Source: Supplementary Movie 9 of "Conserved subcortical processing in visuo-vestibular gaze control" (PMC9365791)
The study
The authors examine how lampreys move their eyes to stabilise gaze, using vestibular and visual stimulation, eye tracking, muscle and brain recordings, and lesions.

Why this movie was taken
It is part of the tests of whether swimming itself affects the eyes. It shows a semi-intact lamprey preparation filmed from above through a microscope: skin, muscle and cartilage are removed over the head to expose the brain and both eyes, the rest of the body is left intact, and the head is immobilised. Swimming is either spontaneous or evoked by gently pinching the tail. Coloured dots are DeepLabCut tracking labels, not fluorescence: four on each eye (blue to purple on the upper eye, pink to orange on the lower) and two yellow ones on the rostral body. Inset traces at left: top (blue), position of one eye; bottom (yellow), tail movement. The insets start empty. No scale bar, clock or frame rate is given. The file does not say whether the optic nerves and labyrinths were still intact here, or which lamprey species was used.

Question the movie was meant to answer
What, if anything, do the eyes do during swimming when the head is held still?

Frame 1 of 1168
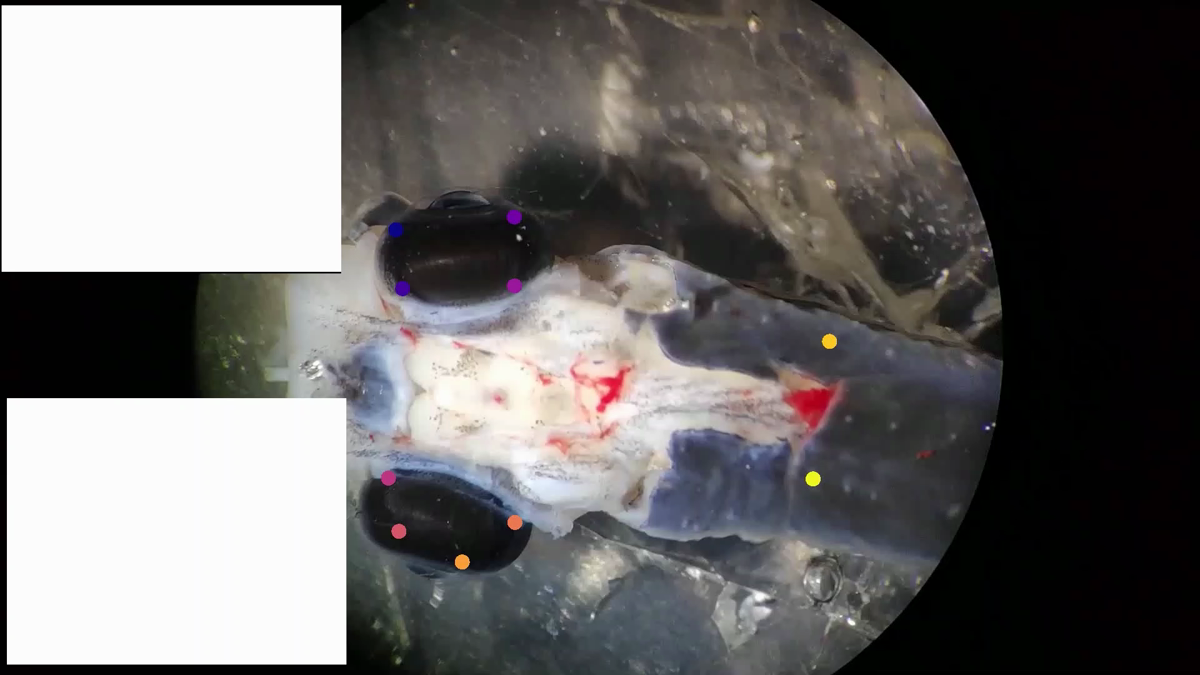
This is a lamprey brain still connected to its eyes and to a swimming body. The opened head shows the pale brain along the midline, leading into the hindbrain, with an eye on each side. Behind it, the muscular rostral body carries two tracking labels.

In lampreys generally, brainstem reticulospinal neurons drive spinal networks in which excitatory interneurons power each side and crossed glycinergic inhibition makes the sides alternate, sending a wave of bending tailward. Each eye is turned by six extraocular muscles under oculomotor, trochlear and abducens motoneurons. Normally, vestibular signals from head rotation, supplemented by vision, counter-rotate the eyes and steady gaze.

Immobilising the head should largely remove the vestibular drive. Eye movement locked to swimming would therefore suggest a locomotor signal ascending to the eye motoneurons, either a copy of the spinal motor command or feedback from body stretch. Tissue tugged by the body, residual head motion or visual input would need excluding.

For now, the trunk is already clearly bent toward the lower-eye side, with the skin folded on that flank. The eyes sit at somewhat different angles to the midline, and both traces are empty. The bend suggests a stroke may be under way, but one frame cannot separate a swimming posture from a resting one.

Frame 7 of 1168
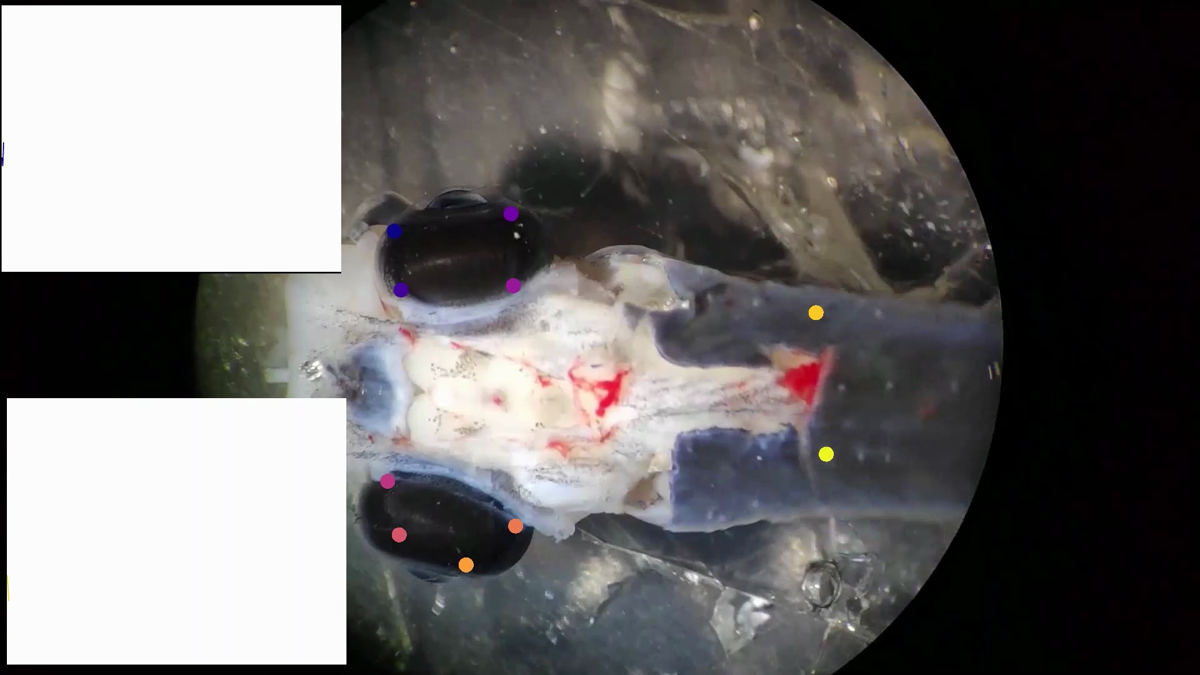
The trunk is unbending: it swings from its lower-eye-side bend back to about straight, pivoting just behind the opened hindbrain while the exposed brain barely moves. The movement runs continuously toward the upper-eye side. The tracking label on that flank is drawn headward while the opposite one moves tailward, so one flank shortens as the other lengthens. Myotomes on the shortening side are probably contracting under spinal drive, but elastic recoil, or force from farther down the trunk, could also straighten this region. In lampreys, bending also stretches edge cells on the spinal cord, the main body-sense receptors and a possible source of feedback (PMC6114910).

Both eyes turn by about one degree in the same sense: the upper eye's caudal end moves outward and the lower eye's moves inward, both following the trunk's swing. The turns are only two to three times the label jitter, while the brain rotates about a tenth of a degree. A shared turn is a first hint of conjugate movement, but tissue traction could produce it too. One swing without a visible reversal cannot establish rhythmic swimming.

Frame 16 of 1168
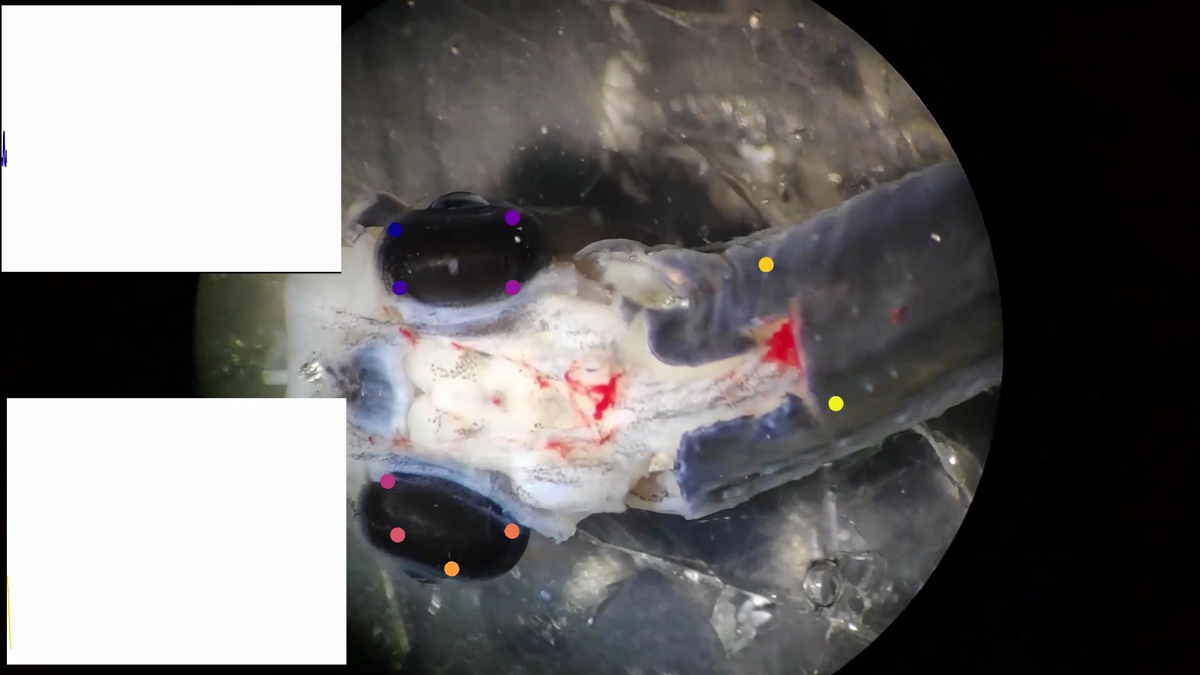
The trunk completes a strong bend toward the upper-eye side and comes nearly to a stop, probably close to the turning point of the stroke. The concave flank shortens and its skin folds behind the head, while the opposite flank is drawn taut. This fits active myotome contraction on the concave side, though skin would also fold if the bend were imposed from farther back. In lampreys, edge cells stretched on the convex side excite their own side and inhibit the other, which helps end such a bend (PMC6114910); no reversal is visible yet, so rhythm remains unproven.

The eyes do not simply follow the trunk. Their first turn, with the swing, reverses while the bend is still deepening. By the end of the bend the upper eye's caudal end has turned inward by about two degrees and the lower eye's outward by about four, well above label jitter. That is a shared rotation opposite to the trunk's swing, while the brain tilts only about a quarter of a degree. Conjugate oculomotor drive is a good candidate, but one half-stroke cannot exclude tissue traction.

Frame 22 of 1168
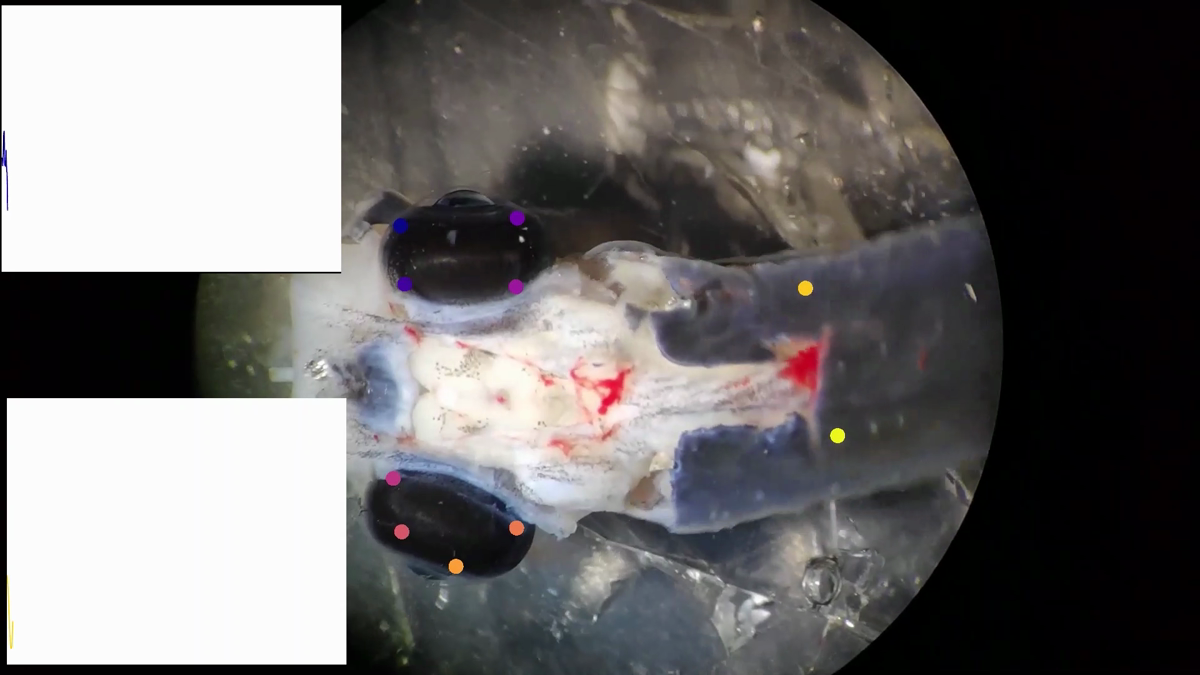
The swim stroke reverses: the trunk swings back toward the lower-eye side and is nearly straight, and the tail trace turns up from its minimum. The formerly concave flank lengthens and its skin folds smooth out, so the force bending that side has been released. This fits the spinal network's handover, in which burst termination and edge-cell feedback let the opposite side take over. Elastic recoil could also account for the return to straight, since the lower-eye flank has not yet clearly bent. The reversal supports swimming, but a second cycle is needed for rhythm.

Both eyes carry on with the shared rotation they began as the bend peaked. The upper eye's caudal end turns inward and the lower eye's outward by a further one to two degrees, reaching their extreme about six frames after the trunk did. The eyes therefore turn against the trunk before its peak and with it during the return, lagging it by roughly a quarter of a stroke. Brain and eyes also slide briefly tailward together, so the body still tugs the "fixed" head and part of the eye trace's drop may be passive. A simple elastic tug would peak with the bend, whereas these turns peak later; a delayed command or a viscous drag remains possible.

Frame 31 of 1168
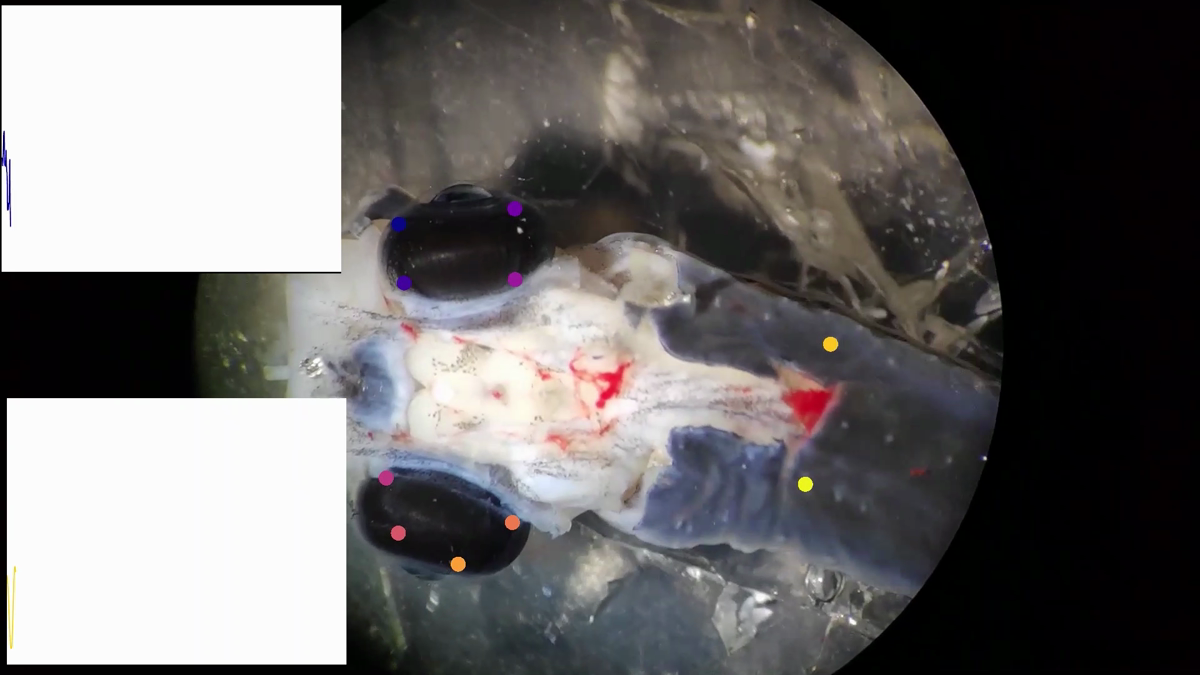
The spinal network completes the opposite half of its stroke. The trunk swings past straight into a clear bend toward the lower-eye side, so elastic recoil alone no longer explains the return. That flank shortens and its skin folds, while the upper-eye flank is drawn taut, fitting alternating myotome contraction. The swing is fast at first, slows, then eases back very slightly, suggesting the next handover is beginning. A full second cycle is still needed to establish rhythm.

Both eyes now reverse together, caudal end outward in the upper eye and inward in the lower, opposite to the trunk's swing. Each turns by about three to four degrees, several times label jitter and far more than the slight tilt of the brain. Most of the upper eye's turn comes late, near the end of the bend. The two eyes have now reversed direction together in both half-strokes, which strengthens the case for conjugate oculomotor drive, perhaps from a locomotor command copy or stretch feedback. However, tissue beside the hindbrain also shifts, and the eye trace jumps up and down with whole-head movement, so traction is not excluded.

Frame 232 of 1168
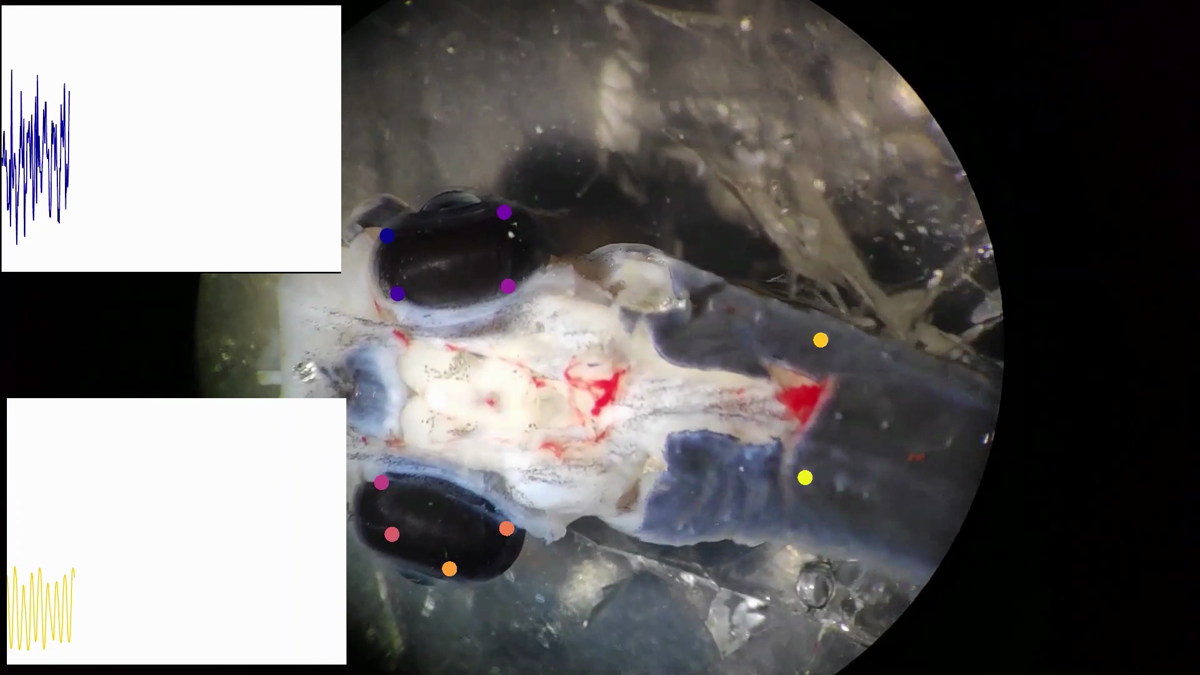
The spinal network is now sustaining rhythmic swimming. Seven further regular cycles of about 28 frames supply the repetition the earlier notes lacked. The trunk crosses straight quickly and slows at each extreme, and skin folds and label spacing swap sides, as expected if crossed inhibition keeps the two myotome columns alternating. Stroke size is less steady than timing: upper-eye-side bends settle slightly smaller, while lower-eye-side bends vary almost twofold from cycle to cycle. Burst strength probably fluctuates while the rhythm holds.

Both eyes turn once per stroke, together. The upper eye swings through about 3.5 degrees and the lower through about 4.5, in the same rotational sense, while the front of the brain rotates about half a degree. The eye trace looks ragged because it follows the sideways position of the upper eye's rostral end, and early head jolts add spikes to it.

The turns lag the trunk by about a quarter of a cycle. Tissue just behind the eyes instead shifts in step with the trunk, each side at its own extreme of the bend. That difference favours a rhythmic command to eye motoneurons, from a command copy or stretch feedback, over direct traction, though a lagging mechanical pull is not excluded.

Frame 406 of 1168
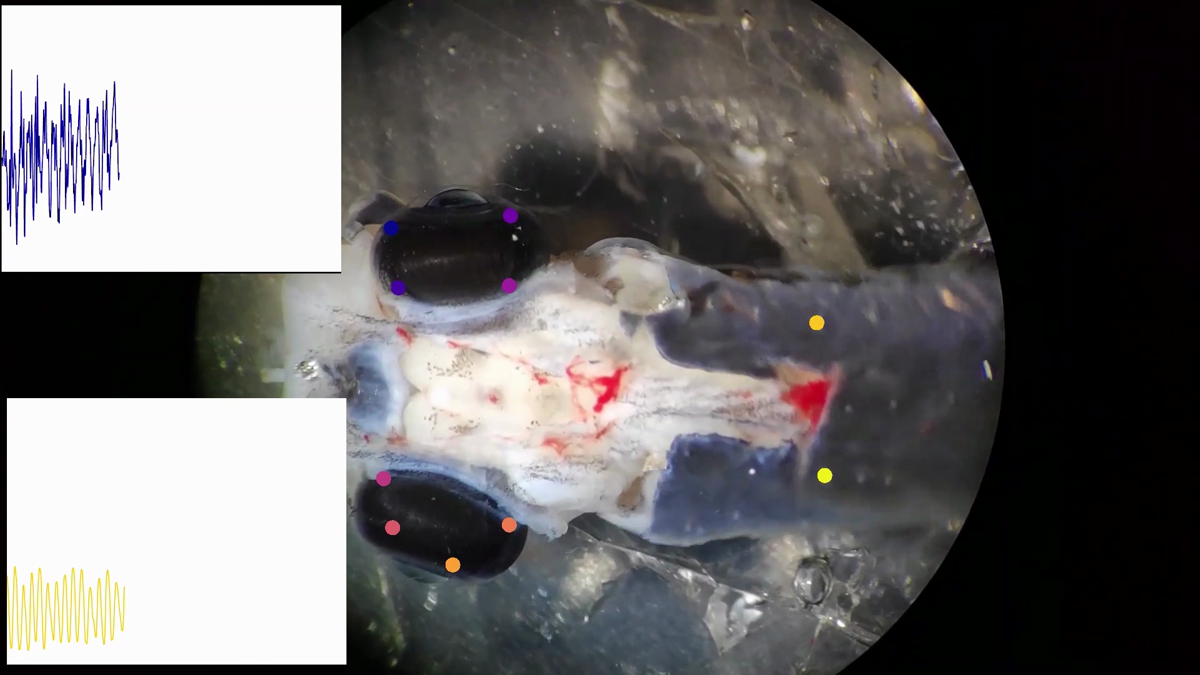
The spinal network keeps swimming going for six more cycles at about 30 frames each, hardly slower than before, so locomotor drive has not stopped. Stroke size still varies: the latest lower-eye-side bend is shallow, and the upper-eye-side bend that follows is the weakest so far, before the trunk swings back past straight. Probably the two sides' myotome bursts differ in strength from cycle to cycle while crossed inhibition preserves their timing.

Both eyes keep turning once per stroke, through roughly four to five degrees, still a quarter cycle behind the trunk. The eye trace looks more regular mainly because the whole head jolts less, so the rotation now stands out.

As the latest bend peaks and releases, the upper eye's caudal end turns inward and the lower eye's outward, reaching their extreme about six frames after the trunk. The weak stroke does not visibly shrink the eye turns. That argues against the body simply dragging the eyes and fits a shared oculomotor command, although one weak stroke is thin evidence.

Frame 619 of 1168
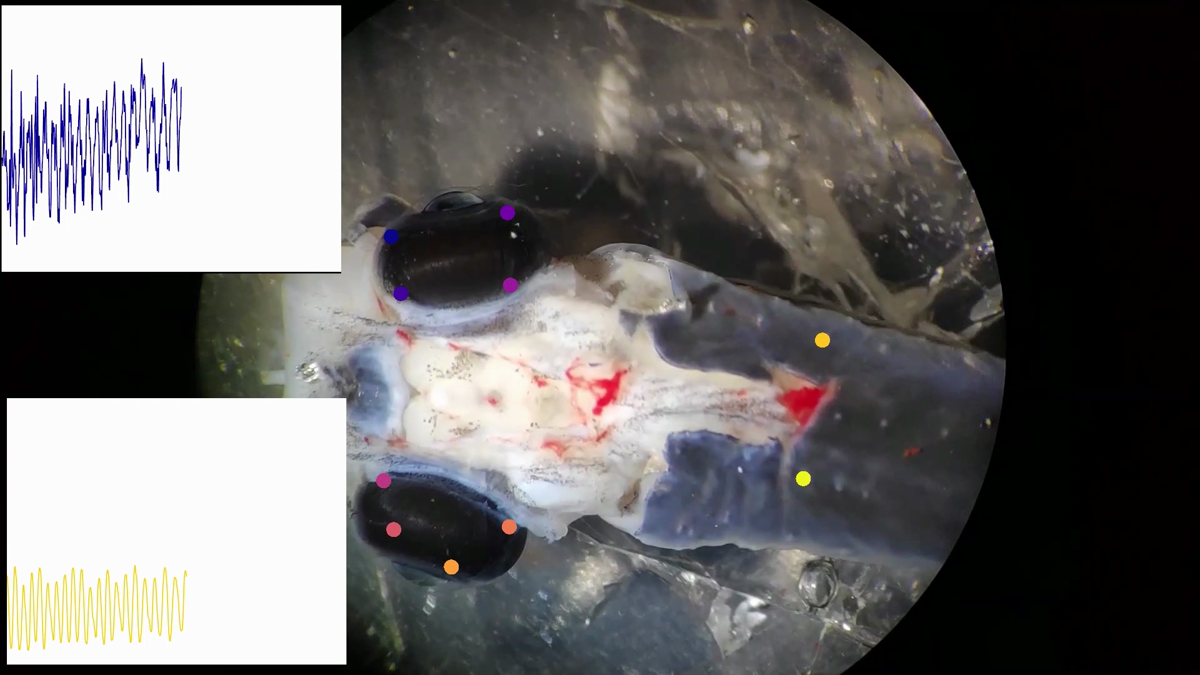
The spinal network keeps swimming going for about six more cycles, but it has slowed to roughly 34 frames per cycle, against about 28–30 earlier. Excitatory drive is probably waning slightly, yet bends remain strong and skin folds still alternate between flanks, so left-right alternation is preserved.

Both eyes slow with the trunk and still turn once per stroke, by about four degrees each. The upper eye's caudal end is outward as the trunk swings toward the upper-eye side, turns inward around that bend's peak and early return, then turns outward again as the opposite bend slows. The lower eye makes the same rotation at the same time, its caudal end moving outward when the upper eye's moves inward. This is conjugate movement, as paired eye muscles on the two sides would produce.

The eyes' angles differ between the two near-straight crossings, while the front of the brain rotates only about half a degree, nearly in step with the trunk. The lag stays near a quarter cycle as the rhythm slows, which fits a phase-locked signal better than an elastic tug. The eye trace also drifts upward: the upper eye's resting angle has shifted caudal end outward by about two degrees, and the head has moved slightly too.

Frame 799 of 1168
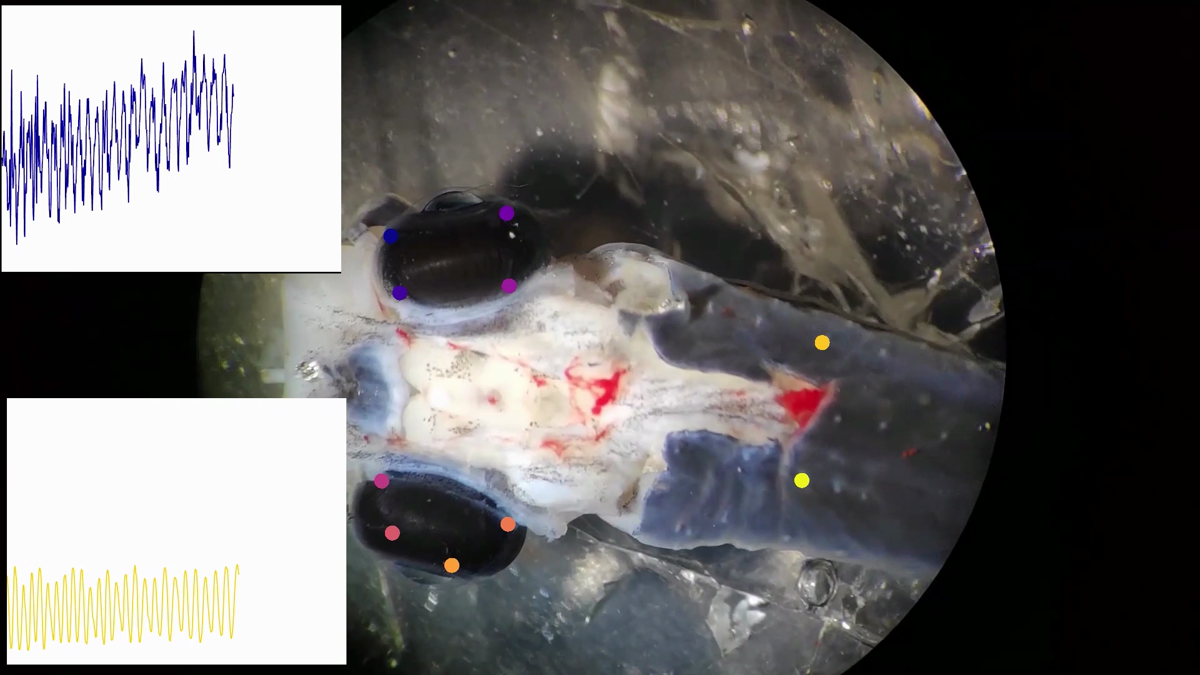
The locomotor network has settled. The trunk makes five more cycles at roughly 35 frames each, with full-sized strokes in the tail trace. My suggestion of waning drive now looks weaker, because the slowing has hardly continued. The trunk still crosses straight quickly and slows at each extreme, and skin folds alternate between flanks.

Both eyes keep pace, with one conjugate turn of about four degrees per stroke. In the latest cycle the upper eye's caudal end turns inward, and the lower eye's outward, around the peak and early release of the upper-eye-side bend, with the extreme near straight. Both then reverse, and turn farthest the other way after the trunk has passed its opposite extreme. The quarter-cycle lag is unchanged.

Tissue just behind the eyes moves in step with the trunk, without that lag, so direct traction explains the turns less well than a rhythmic signal reaching eye motoneurons, from a command copy or stretch feedback. The eye trace's upward drift has levelled off. The upper eye now rests with its caudal end about three degrees farther outward than at the start, which could be a tonic command or settled tissue.

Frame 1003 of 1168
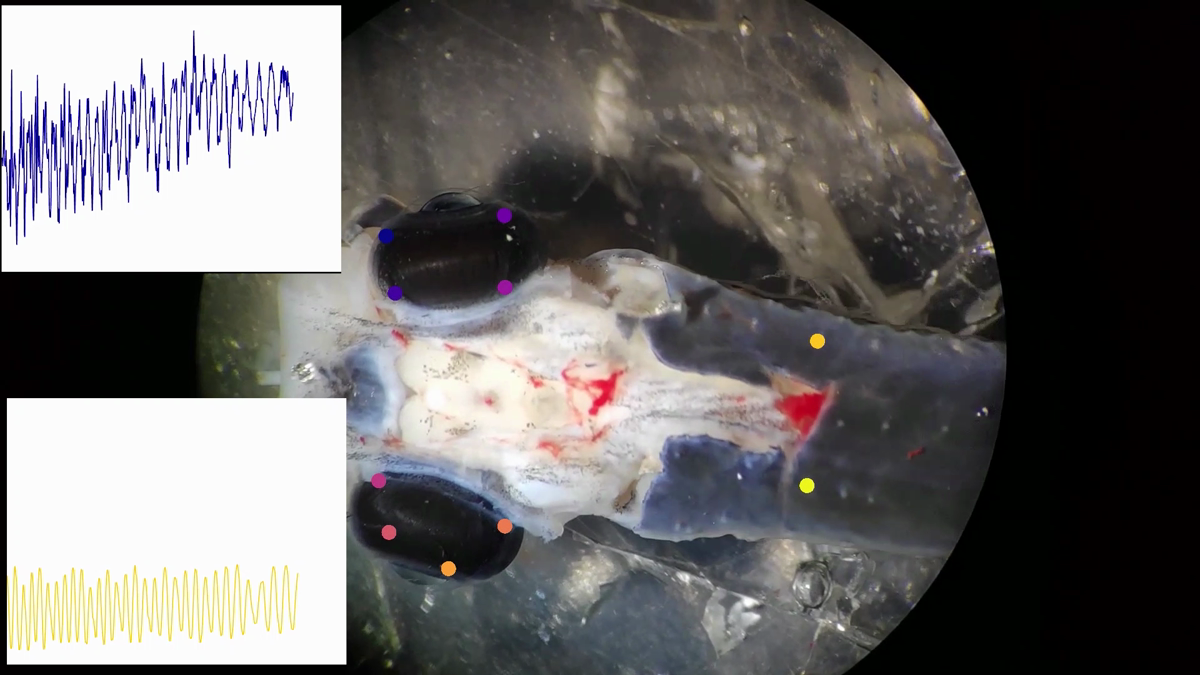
The locomotor network keeps alternating the two sides but slows again: five cycles pass at roughly 42 frames each. Drive to the spinal network probably is waning, though unevenly. The slowing arrives with one weak stroke near frame 855, about a third smaller than usual and at half the usual peak speed, and stroke size then mostly recovers. In the latest cycle the trunk still bends firmly toward the upper-eye side, folding that flank, before swinging back past straight.

Both eyes follow the slower tempo, one conjugate turn per stroke, still about a quarter cycle behind the trunk. Because the cycle has lengthened, the delay has lengthened with it, from about seven frames early on to about ten. A fixed time delay would not do this.

The upper eye now swings through about three degrees, less than earlier, while the lower eye still swings through more than four. During the weak stroke the upper eye turns as far as in neighbouring strokes and the lower eye only a little less. Eye turns that keep their size when trunk speed halves are hard to explain by drag or pull from the body. A rhythmic signal to eye motoneurons fits better, but these images cannot separate a command copy from stretch feedback.

